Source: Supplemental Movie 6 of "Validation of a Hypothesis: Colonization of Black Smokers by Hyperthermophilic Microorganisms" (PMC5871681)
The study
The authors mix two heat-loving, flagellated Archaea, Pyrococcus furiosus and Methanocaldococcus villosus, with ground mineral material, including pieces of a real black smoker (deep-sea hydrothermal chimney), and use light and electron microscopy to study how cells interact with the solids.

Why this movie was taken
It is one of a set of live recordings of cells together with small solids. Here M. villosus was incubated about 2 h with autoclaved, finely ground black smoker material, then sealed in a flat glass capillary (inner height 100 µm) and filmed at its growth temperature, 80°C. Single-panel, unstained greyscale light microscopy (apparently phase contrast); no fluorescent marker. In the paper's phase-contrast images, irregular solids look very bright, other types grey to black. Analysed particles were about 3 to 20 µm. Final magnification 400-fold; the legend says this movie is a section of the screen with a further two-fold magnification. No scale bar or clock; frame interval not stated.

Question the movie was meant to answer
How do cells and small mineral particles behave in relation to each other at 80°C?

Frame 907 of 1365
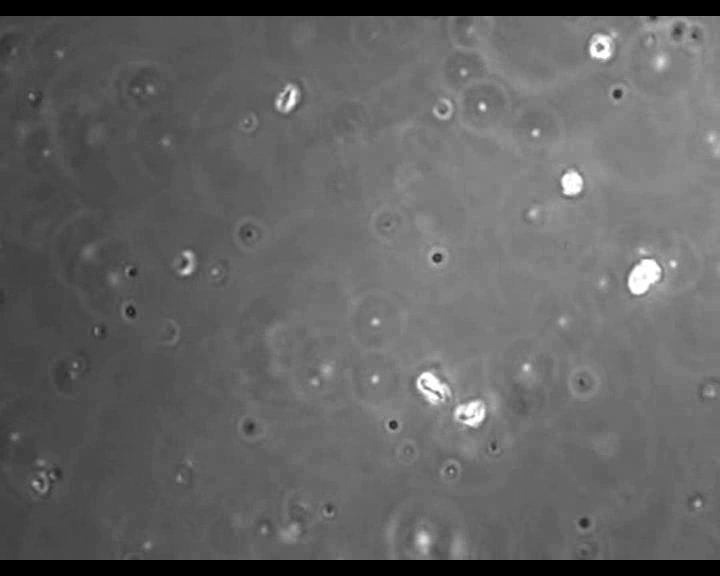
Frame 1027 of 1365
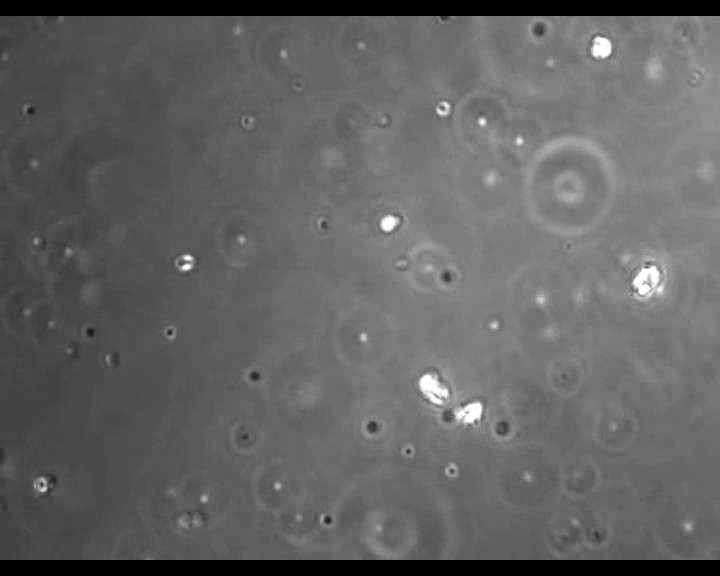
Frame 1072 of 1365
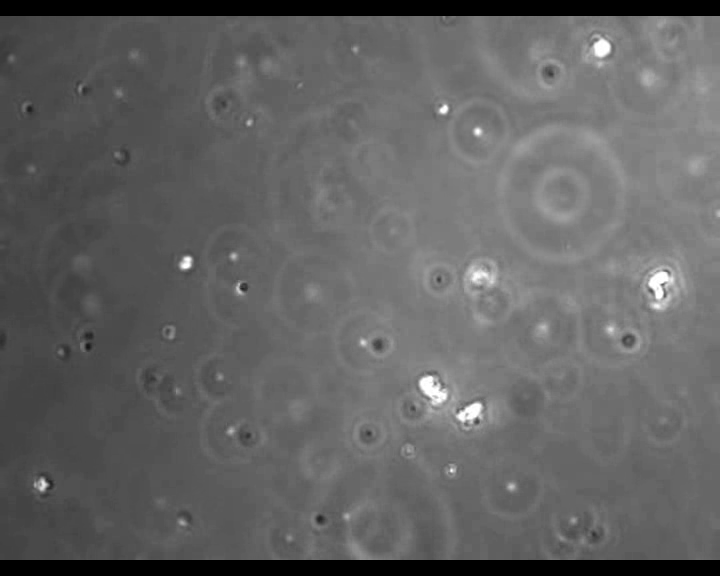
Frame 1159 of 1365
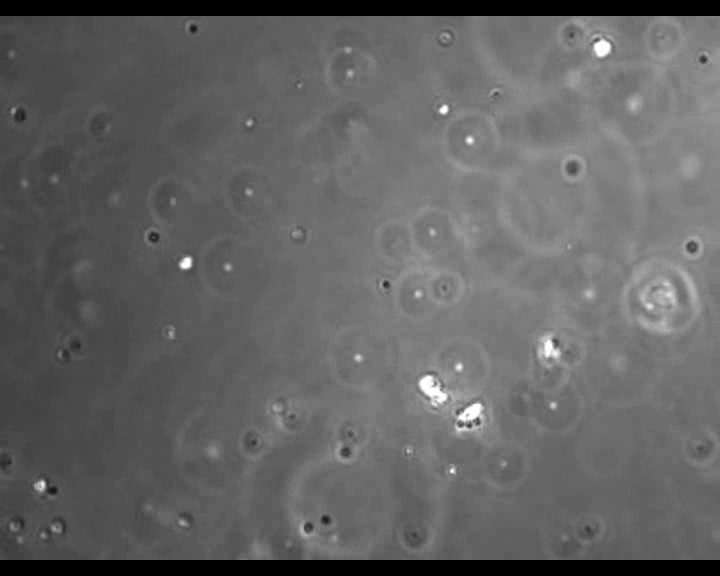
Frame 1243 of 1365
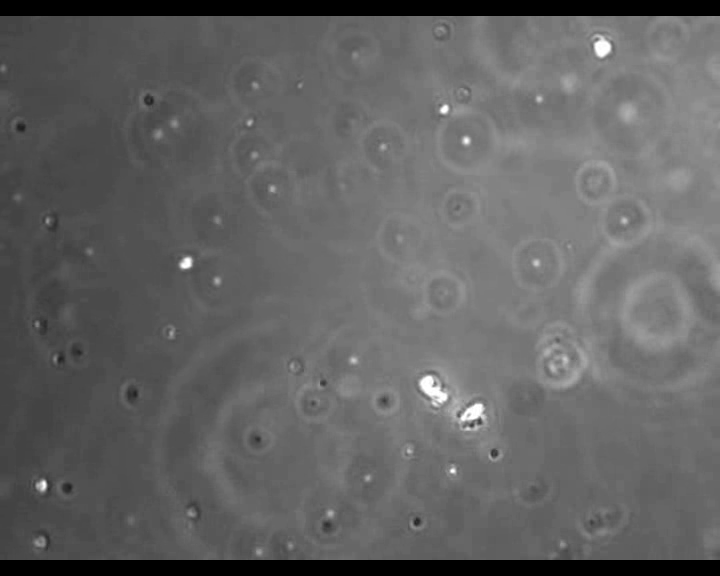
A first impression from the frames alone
A cell-sized body is at the largest grain's edge both before and after it changes face and lifts out of plane. Seen: a small body lies at the lower edge at 1090, and a dark cell-sized body lies at nearly the same edge at 1129, after the change of face near 1111 and before the grain blurs into rings by 1159. My notes followed contact only to about 1108, so contact may span the release. Known: this species adheres with archaella. Inference: an attached cell could pry or turn a weakly held grain. The grain had already slid by 1049, so the body may be a passenger or a neighbour.

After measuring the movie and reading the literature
Grain turns and lifts while cells come and go
One swimming microbe crept around the edge of a mineral grain just before the grain turned and floated up, but the bodies seen there afterwards were two different passers-by, the grain had already shifted before that microbe arrived, and an equally long visit much earlier had not freed it.

First, what could not be tested. Only every third frame is available, so the key frames between 1108 and 1114 are incomplete, no stain identifies the bodies as cells, and no measurement shows why the grain lifted. The cause is therefore untested, and all statements concern one grain and one release.

What is seen is a real visit. A dark, cell-sized body swims in from the lower left at 1072-1084, reaches the grain's right rim at 1087 and is visible there in 7 of 8 sampled frames to 1108. It keeps no fixed place: it ends about 24 pixels up the flank while the grain moves by about 4. This resembles the authors' "scanning motion".

The bodies at 1129 are not this visitor. Two bodies approach from below at 1120-1126, pass the edge at 1129 and are moving off by 1135. The first reader's condition for refutation is largely met for these bodies.

One point stands against my reading. At 1111 the grain changes face and the visitor is lost in glare; from 1114 to 1132 a dark spot rides the upper-right rim. It could be the same cell, but a shallower notch was there from about 1069. The visit is also longer than typical chance crossings of empty rings (median longest stay 2 sampled frames, 90th percentile 13).

Three things speak against prying. The grain had already turned and slid at 1024-1048, with no resolved body at the onset. A body stayed at the same grain's lower rim for about 11-12 sampled frames at 46-79, then left, and the grain did not move. Three dark bodies stayed on the lower centre grain from 1129 to about 1255 without lifting it. Contact is thus not sufficient, though these are only two grains. A hidden cell or weakened grip with flow remains possible. Refocusing is not the cause, since the centre pair keeps its place and bright area. Automatic rim counts were unreliable and are not used.

The exact event was found in 0 of 4 other movies sampled; particles do travel in Movie 7.

The nearest paper opened is the source itself, PMC5871681: this movie's caption already says that M. villosus adheres to a small particle and moves it. All three figures were opened and none shows this grain. What remains is a correction: a real visit, a mistaken before-and-after match at 1129, and no causal case.

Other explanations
(1) Body 1 re-lodged at the upper right and pried or carried the grain: 0.15. FOR: timing at 1108-1114, darker spot. AGAINST: earlier loosening, pre-existing notch, long visit without release at 46-79, and three dark bodies on the lower centre grain from 1129 to about 1255 without lift (0 of 1 grain). (2) An unseen cell beneath or behind the grain: cannot be excluded, and it would fit the turn at 1024 and the authors' claim. (3) Weakened grip with local flow: cannot be excluded; no flow was measured, and the stuck centre pair does not report flow. (4) Refocus or stage drift: excluded for the lift after 1135, since the centre pair holds place and bright area; refocusing does occur around 775-865.

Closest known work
PMC5871681 (opened; source, nearest): states that cells bind small particles and move them, in this same movie, after scanning. It does not follow this grain or separate carrier from visitor. PMC4992151 (opened, passages): Chlamydomonas entrains 1 µm beads in rare close encounters; same idea of contact moving a particle, but a larger swimmer and a free bead. PMC4932553 and PMC9568603 (not opened, abstracts only): bacteria moving vesicles; Caulobacter on beads. What is left as new: only the frame-level detail that visitor and later bodies differ, which is a correction, not a new effect.

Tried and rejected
Tests that could not be run: frames 1109, 1110, 1112 and 1113 (not decoded; a check refused a re-opening), identity of the bodies (no stain), and flow speed. Automatic rim counts came out unreliable: a check misses cells in bright halos (3 of 8 frames at 1085-1110 though 7 of 8 are visible; baseline 1 of 100, 0 of 100, 7 of 100), and taken alone it would favour a link between contact and release; a check scored the grain's own edge as occupied in 78-92% of frames; a check, median-subtracted, marked 22 episodes on the stationary grain at 1-757 (4 of at least 5 sampled frames), but looking at them showed drifting out-of-focus bright spots and brightness changes at 529-547, 730-757 and 898-925, and 21 of 21 frames were marked in the positive-control window, so it does not discriminate. Only the eye-checked visit at 46-79 and brief contacts near 91 and 241 are kept. Other releases were inspected by eye only: a body near the first grain before it slides, bodies leaving the mid-right grain at 928-937, no clear carrier at 757-775 on the lower-left grain; too few to test. Bright-area tracking of two small reference grains failed.

